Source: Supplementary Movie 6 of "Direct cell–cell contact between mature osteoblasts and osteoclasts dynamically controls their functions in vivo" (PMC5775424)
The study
The authors use intravital two-photon microscopy of skull bone in living, anaesthetised mice to film bone-forming osteoblasts and bone-resorbing osteoclasts together, and test how the two cell types relate in space and time and whether parathyroid hormone (PTH) alters this.

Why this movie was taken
It is the 6-week PTH condition of a series with control, 1-week and 3-week mice. Female Col2.3-ECFP/TRAP-tdTomato mice received PTH subcutaneously (40 µg/kg/day, 5 days/week). Cyan: mature osteoblasts (ECFP); red: mature osteoclasts (tdTomato); blue: bone (second harmonic signal). Yellow is not a dye: it is added by software where cyan and red voxels co-localise in 3D, scored as contact. One field is shown first as recorded, then after co-localisation analysis, apparently as two passes, so the clock probably restarts. Clock 0:00:00 to 8:00:00 (h:min:s); stacks about every 5 min per the methods; playback 4500×. Scale bar 100 µm.

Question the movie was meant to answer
After 6 weeks of PTH, where are osteoblasts and osteoclasts relative to each other, and where, how often and for how long do they touch over 8 h?

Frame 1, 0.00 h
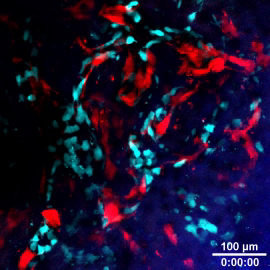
The bone surfaces that line the marrow spaces inside the skull are remodelling sites, where two cell types act in opposition. Osteoblasts, of mesenchymal origin, lay down collagen matrix that then mineralises; osteoclasts, fused from monocyte-lineage precursors, seal onto bone and dissolve it with acid and proteases. Osteoblast-lineage cells control osteoclast formation through RANKL and OPG, and PTH acts on that lineage. Given intermittently, PTH is known to favour net formation, though resorption usually rises too. The movie asks whether six weeks of it brings the mature cells together, and whether they signal by touch or mostly at a distance.

At the start both populations are abundant and intermingled. Col2.3-ECFP osteoblasts, compact or flattened, line up in curved rows and clusters, probably following marrow cavity walls; one group rings a dark space, with an osteoclast at either end. TRAP-tdTomato osteoclasts are far larger, some branched or stretched along the same contours, suggesting spread or migrating cells as well as compact ones. Many lie right beside osteoblasts, while others stand apart, so the two are neither segregated nor uniformly paired. Pale overlaps suggest possible contacts, but cells at different depths could produce them, so touch awaits the 3D co-localisation. One frame cannot show motility or contact duration.

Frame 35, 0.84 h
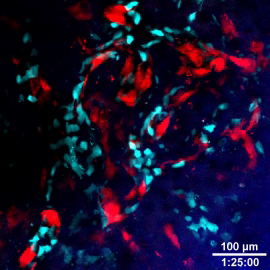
Over the first 85 minutes, the osteoclasts reshape while largely staying in place, and the osteoblasts mostly hold their ground. Gradually, the osteoclasts inside the large arc of osteoblasts contract from a loop-like outline into denser lobes, the one at the top edge becomes more compact, and the group toward the bone-rich side resolves into rounder bodies. A lone spindle-shaped osteoclast near the lower edge lengthens at one end. Actin-driven extension and retraction probably underlies this, as cells shift or reseal their grip on bone, though slight depth drift could exaggerate it. No cell visibly crosses the field, so the stretched shapes I earlier read as possible migration need not mean travel.

The neighbourhoods therefore persist: one osteoclast stays cradled by osteoblasts, and two still flank the osteoblast ring. Such stable proximity would allow prolonged local signalling, soluble or by touch, but does not itself demonstrate contact or show whether resorption is under way.

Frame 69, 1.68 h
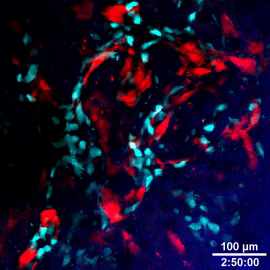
Between 1:25 and 2:50, individual osteoclasts keep remodelling their edges while the osteoblast rows stay in place. The clearest change is in a slender osteoclast strand that had bridged the central osteoblast cluster and a smaller osteoblast group toward the bone-rich side. The part of the bridge nearer that smaller group thins until it is lost by about 2:30, yet osteoclast signal stays strong beside the far osteoblasts and brightens beside the central cluster. Cytoplasm has probably drained from the bridge while both ends hold, though part of it could have left the imaged depth, or two cells may be parting.

Elsewhere, the osteoclast lining the large osteoblast arc extends along that row toward the topmost osteoblasts, and the cradled osteoclast narrows slightly and extends a tip without leaving its osteoblasts. The lone spindle osteoclast, which had lengthened at one end, now draws up its rear and advances its centre by about 15 µm. Extension followed by tail retraction resembles slow crawling, but still no cell crosses the field.

Neighbourhoods thus outlast particular protrusions: osteoclasts could probe or release nearby osteoblasts within an hour or so while staying within range of soluble signals. Actual touch remains unproven.

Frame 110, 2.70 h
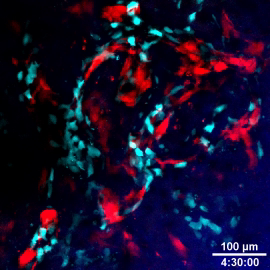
From 2:50 to 4:30 the osteoclasts change shape slightly more slowly, while the osteoblasts reshape at least as much as before. The thinned bridge of the slender osteoclast stays lost from view, but osteoclast signal persists at both its ends, so the two osteoblast groups each keep an osteoclast neighbour for well over an hour without a visible connection.

Among the crowded osteoclasts on the bone-rich side, one becomes rounder and more compact, while the isolated osteoclast beyond them draws into a narrower, pointed shape. Actin turnover in cells that remain attached would explain shape change without travel. Osteoblasts keep their places, yet one rounded cell outside the large arc begins to elongate, so settled, matrix-secreting cells are not rigid.

Signal overlap strengthens where the uppermost osteoclast spreads around its osteoblast, along the upper arc, at the osteoblasts beside the cradled osteoclast, and around the osteoblast ring, where the upper osteoclast has come to meet the ring's near edge. These are good candidates for touch. Stacking in depth remains possible, and most osteoclasts still show no obvious overlap, so proximity is more widespread than apparent contact.

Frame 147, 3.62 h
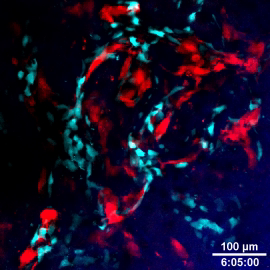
Osteoclasts now push out as well as pull in. Between 4:30 and 6:05, the slender osteoclast's lost bridge fills in again along its earlier course, rejoining the signal beside the central osteoblast cluster to that beside the bone-rich-side osteoblasts. The thinning was therefore reversible, probably because cytoplasm flowed back or protrusion was renewed, although a shift in depth could account for part of it.

In the crowded osteoclast group, a fine tip extends into the space enclosed by the osteoblast arc from about 5:20. The branched osteoclast nearer the bone edge fills out into a broader body while its lower arm narrows, and the isolated pointed one becomes blunter, suggesting that cells redistribute cytoplasm without leaving their sites.

Osteoblasts keep their rows but lengthen in places: two once-rounded cells outside the arc become roughly twice as long as wide, and one beside the branched osteoclast's lower arm is longer and thinner. Overlap persists at the uppermost osteoclast, now stretching into an arch against its osteoblast, and at the osteoblast ring, whereas along the upper arc it falls by about two thirds. The first two are therefore the better candidates for lasting contact.

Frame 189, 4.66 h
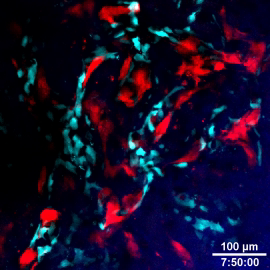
An osteoclast withdraws from osteoblasts it had reached. The one lining the large osteoblast arc loses about 50 µm of its upper end: the strip toward the topmost osteoblast cluster thins, breaks into faint remnants by about 6:55 and is almost gone by 7:15, leaving a compact spindle. Because neighbouring cells stay in view, retraction is likelier than depth drift, though a separate thin cell leaving the plane is possible. Overlap at the arc's upper part fades with it, but lower down, where the cell body thickens, overlap increases slightly, so the cell appears to shift its hold along the row.

The slender osteoclast pulls its tail roughly 30 µm away from the central osteoblasts and thickens toward those on the bone-rich side, where overlap persists. It now looks like one elongated cell shifting its mass, probably by actomyosin contraction.

Inside the osteoblast ring, osteoclast signal fills part of the once-dark space, is strongest from about 6:40 to 7:25, then nearly vanishes by 7:50. An osteoclast may have put a lobe between the ring's osteoblasts and withdrawn it, although a cell passing through the imaged depth would look alike. The crowded group's fine tip also disappears. Osteoblast rows hold, while the uppermost osteoclast keeps its overlap, so apparent contacts range from transient to hours-long.

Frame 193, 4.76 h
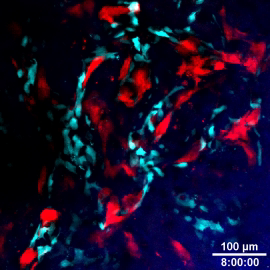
Neither cell type visibly rearranges over these last ten minutes, 7:50 to 8:00. The osteoclast lining the osteoblast arc remains a compact spindle without regrowing its lost end, the slender osteoclast stays gathered toward the osteoblasts on the bone-rich side, and the last trace of osteoclast signal inside the osteoblast ring goes. Osteoclast remodelling here thus becomes evident over tens of minutes to hours, so stacks about every 5 min should catch most large extensions and retractions but could miss brief touches by fine tips.

At 8 h, osteoblasts still hold their rows, though several have lengthened, while most osteoclasts have changed shape without leaving their neighbourhoods; the lone spindle has crept about 35 µm since the start. Overlap remains at the uppermost osteoclast, around the osteoblast ring and at the slender cell's leading end, but is slight beside the cradled cell, and many osteoclasts lie close to osteoblasts without obvious overlap. Signalling by soluble factors could operate across such gaps, though this is not shown. No co-localised voxels are marked yet, so which overlaps are true contacts remains open.

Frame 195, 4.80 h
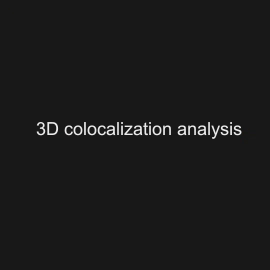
The bone cells do nothing visible here: a title card, "3D colocalization analysis", replaces the tissue, so it marks the end of the first 8 h pass rather than any biological change. The same cells will probably be shown again with their overlaps tested in depth.

That test matters because osteoblasts and osteoclasts can lie above one another in the marrow space and seem to touch. If the uppermost osteoclast, the osteoclasts flanking the ring and the slender cell's leading end truly meet osteoblasts, co-localised voxels should persist or build up there; at the upper end of the osteoblast arc, they should fade as the osteoclast withdraws. If they are absent, stacking in depth becomes the likelier explanation.

Even a positive voxel shows closeness only within the microscope's resolution, poorest along depth. Membrane-bound signalling, which in other work includes ephrin–Eph pairs, needs far tighter apposition, so co-localisation would permit it without proving it. The stake is functional: in other intravital work from this field, osteoclasts touching osteoblasts were not resorbing, while those without contact were [PMC7604953].

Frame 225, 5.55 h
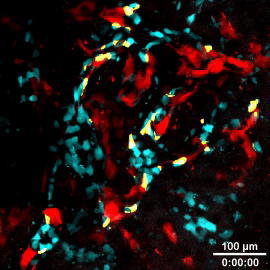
At the restarted clock's 0:00, osteoblasts and osteoclasts already meet at many small, scattered sites, so some of the closeness survives testing in depth. Co-localised voxels mark the uppermost osteoclast, the osteoblast arc, the cradled osteoclast's osteoblast-facing side, and both osteoclasts flanking the osteoblast ring. The slender osteoclast has patches toward both osteoblast groups and another midway, so one cell can apparently engage several osteoblasts at once. Apparent contact is thus more widespread than I judged from raw overlap.

It remains selective: most of the crowded osteoclasts' surface, the lone spindle and the large osteoblast groups beside the arc and in the bone-rich area are largely unmarked. Mature cells could therefore use local touch alongside soluble signals, rather than either alone. Some patches are about 20 µm across, nearly cell-sized, so optical blur or thresholding probably enlarges them beyond the true membrane interface. Duration, and any PTH effect, cannot be read from this one time point.

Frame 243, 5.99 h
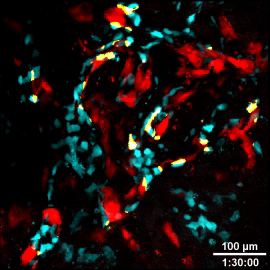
Contacts are turning over at different rates while the cells stay put. Over 90 minutes, co-localisation persists at the uppermost osteoclast, the top of the osteoblast arc, the cradled osteoclast, mid-way along the slender one and at the branched osteoclast's tip, so some contacts probably last at least that long. Elsewhere they form or dissolve: the small osteoclast outside the arc gains two sites with neighbouring osteoblasts by 0:30 and keeps both, whereas the large osteoclast below the central cluster loses most of a broad site although that osteoblast remains beside it. By 1:30 the osteoclast above the osteoblast ring has no marked contact, and its partner below has only a small one.

Slight edge movements, probably actin-driven, could make or break such contacts without cell travel, though thresholding of dim signal could also switch marks on or off. This pass advances in 30-minute steps, so briefer touches would be missed.

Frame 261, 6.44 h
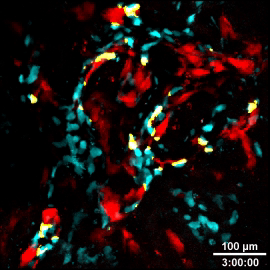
Osteoclasts build extensive contact around the osteoblast ring without relocating, so broken contacts can re-form and grow. The upper osteoclast, unmarked at 1:30, meets the ring again by 2:00, and by 3:00 its contact spreads over roughly 300 µm²; beside its lower partner, contact grows about threefold. Raw overlap rose there over the same hours in the first pass, so real approach is likely, although dim signal crossing the threshold could exaggerate the spread.

Elsewhere contacts are lost: the small osteoclast outside the arc gives up one of its two sites by 2:00, apart from a small reappearance at 2:30, and the large osteoclast below the central cluster is reduced mainly to one small contact at the cluster's lower edge. Co-localisation persists along the main arc, at the uppermost and cradled osteoclasts and at the branched one's tip, so these contacts probably last 3 h, though brief gaps between steps would be missed.

The slender osteoclast's connecting strand fades by 3:00, as in the first pass, yet contact with the bone-rich-side osteoblasts broadens. Losing a visible bridge therefore does not mean losing touch at its ends.

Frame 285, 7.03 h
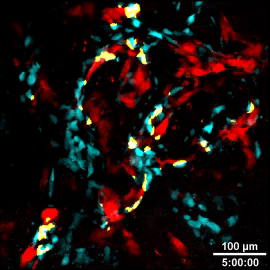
Osteoclasts re-engage osteoblasts they had released while letting other contacts shrink, so touch is redistributed with little cell travel. Total marked contact is highest in this interval, around 4:00 to 4:30. The large osteoclast below the central cluster, left at 3:00 with little more than a small contact at the cluster's lower edge, enlarges that contact and by 5:00 also meets a flattened osteoblast along about 30 µm. Actin-driven edge movements probably brought the membranes back together, though dim signal crossing the threshold could contribute.

The osteoblast ring now carries the broadest contact in the field, covering much of its upper and lower osteoblasts, and faint osteoclast signal begins to show in the space they enclose. The upper osteoclast, or another cell, may be reaching in between them.

The branched osteoclast gains a small contact with another osteoblast by 3:30 and keeps it, while the one at its tip shrinks. The small osteoclast outside the arc likewise loses most of its remaining site. By contrast, contacts at the top of the arc broaden, and those at the uppermost and cradled osteoclasts persist, now probably for 5 h. The crowded osteoclasts lose their last marks, so lying close to osteoblasts need not produce contact.

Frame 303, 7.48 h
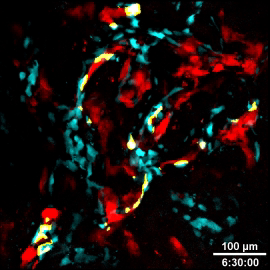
Osteoclasts shift their contact along osteoblast rows rather than simply gaining or losing it. At the top of the large arc, two contacts hold until 5:30, shrink by 6:00 and are gone by 6:30, though their osteoblasts remain. The osteoclast signal between them also recedes, matching the withdrawal seen in the first pass, so retraction is a likelier cause than thresholding. Farther down, the arc-lining osteoclast keeps its main contact and a small lower one lengthens by 6:00.

Inside the osteoblast ring, osteoclast signal spreads across the enclosed space by 6:30, and co-localised edges line it against the osteoblasts on both sides. An osteoclast lobe probably pushes between them, although a cell at another depth remains possible. Below the central cluster, contact sites approach one another by 6:30 into a nearly continuous strip of about 75 µm along flattened osteoblasts.

The cradled osteoclast loses contact at its lower tip but keeps its osteoblast-facing side, and the small osteoclast outside the arc loses its last site. The crowded osteoclasts put out a fine process by 6:00 that gains no mark, so reaching out need not produce contact. Broad contacts along shared contours tend to outlast small ones, though larger patches also survive thresholding better.

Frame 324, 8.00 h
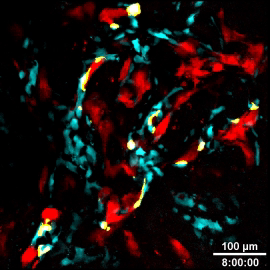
Osteoclasts end the recording still redistributing their contacts rather than separating from osteoblasts. The slender cell pulls in its tail toward the central osteoblasts by 7:30, yet keeps both contacts along the rest of its body, as expected if one cell contracts. The arc-lining osteoclast also withdraws its upper end: contact there shrinks while the lower one lengthens to 8:00. In the osteoblast ring, the osteoclast signal filling the middle recedes by 7:30 and is gone by 8:00; the contacts lining it go too, while those beside the two flanking osteoclasts stay.

A small osteoclast inside the arc shows the brief extreme. It gains contact with a thin osteoblast by 7:00, extends it by 7:30 and loses it by 8:00 without moving away, though thresholding could mimic this. The strip below the central cluster shortens to about 55 µm, while a new contact enlarges at the base of the large osteoclast there.

The uppermost and cradled osteoclasts, the arc, the slender cell and the branched cell's tip keep contact at every step shown, probably for 8 h. Separate contact patches have nevertheless fallen to roughly half their starting number. Lasting and brief touch thus coexist, while many cells stay unmarked, leaving room for soluble signalling. Any PTH effect needs the other mice.

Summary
On living skull bone, mature osteoblasts form matrix and mature osteoclasts resorb it, coordinating through soluble and membrane-bound signals. After six weeks of PTH, both populations were abundant and intermingled at 0:00. Over 8 h, most osteoclasts reshaped without leaving their neighbourhoods, probably through actin-driven extension and contraction; a lone spindle crept about 35 µm. Osteoblasts kept their rows and clusters, but several lengthened. The slender osteoclast's bridge between two osteoblast groups thinned from view by about 2:30 while osteoclast signal stayed at both ends, refilled by 6:05, and then its tail withdrew toward the bone-rich side by 8:00. The osteoclast lining the large arc reached toward the topmost osteoblasts until about 5:00, then withdrew that end by about 7:15.

The co-localisation pass showed selective contacts that turned over within these stable neighbourhoods. Some persisted at every step, as at the uppermost and cradled osteoclasts. Others came and went: around the osteoblast ring, contact was small at first, became the broadest in the field by about 3:00 and followed osteoclast signal that entered the ring and left again by 8:00; below the central cluster it fell to a small site at 3:00, formed a strip of about 75 µm by 6:30 and then shortened. Resorption, bone formation and signalling were not measured.

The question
The movie answers this partly. Osteoblasts and osteoclasts share the same contours and often touch at the resolution of the analysis, yet many osteoclasts, including most of the crowded group, and large osteoblast groups stay unmarked. The raw frames at 0:00 and 4:30 show the intermingling; the co-localisation frames at 3:00 and 8:00 show scattered contacts. Separate patches number about 30 at first and about 16 at 8:00, and marked area peaks near 4:30. Of 57 patches followed in 30-minute steps, 12 lasted the full 8 h and 6 appeared at only one step. Exact durations need the 5-minute stacks, and membrane apposition is unresolved.

In the companion movies, the control and 1-week fields show more segregated populations, with marks on roughly 3–7% of osteoblast area, against about 10% at 3 weeks and 11–13% here by the same measure. That fits reports that PTH mixes these cells and increases their contact, inhibiting resorption [PMC8035405], but one field per condition, with unknown display settings, cannot establish the effect.

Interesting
Some osteoblast-sized bodies carry both reporters. One beside the central cluster is marked at every step and keeps clear osteoclast-reporter signal even at 0:00, when almost none lies beside it. Equally bright osteoblasts next to it show almost none, which argues against simple bleed-through. An osteoclast may wrap or engulf an osteoblast, reporter-bearing material may pass between them, or a thin osteoclast may lie above or below. Confidence is low for the cause, moderate for the double signal. Single-reporter mice and correlative electron microscopy would test it.

Some osteoblasts lengthen. The one beside the branched osteoclast's lower arm is oval at 0:00 and about twice as long, roughly 45 µm, and half as wide at 8:00, with its projected area nearly unchanged; two rounded cells outside the arc also elongate. They could be flattening toward a lining-cell state or turning edge-on. Flattening would be unexpected under PTH, which is reported to turn lining cells into active osteoblasts [PMC8678613], unless it reflects time since the last dose or the imaging itself. Confidence is good for the shape change, low for its meaning. Sparse membrane labelling, bone-formation dyes and the same measurement in control mice would help.

Osteoclast signal enters the osteoblast ring between about 3:00 and 7:20 and is gone by 8:00, with co-localised edges on both sides. An osteoclast may push a lobe between osteoblasts and pull it back, perhaps testing or parting them; a cell passing through the imaged depth is the main alternative. Confidence is moderate. The original depth slices would decide, and a pH probe would show whether the lobe acidifies the bone beneath.

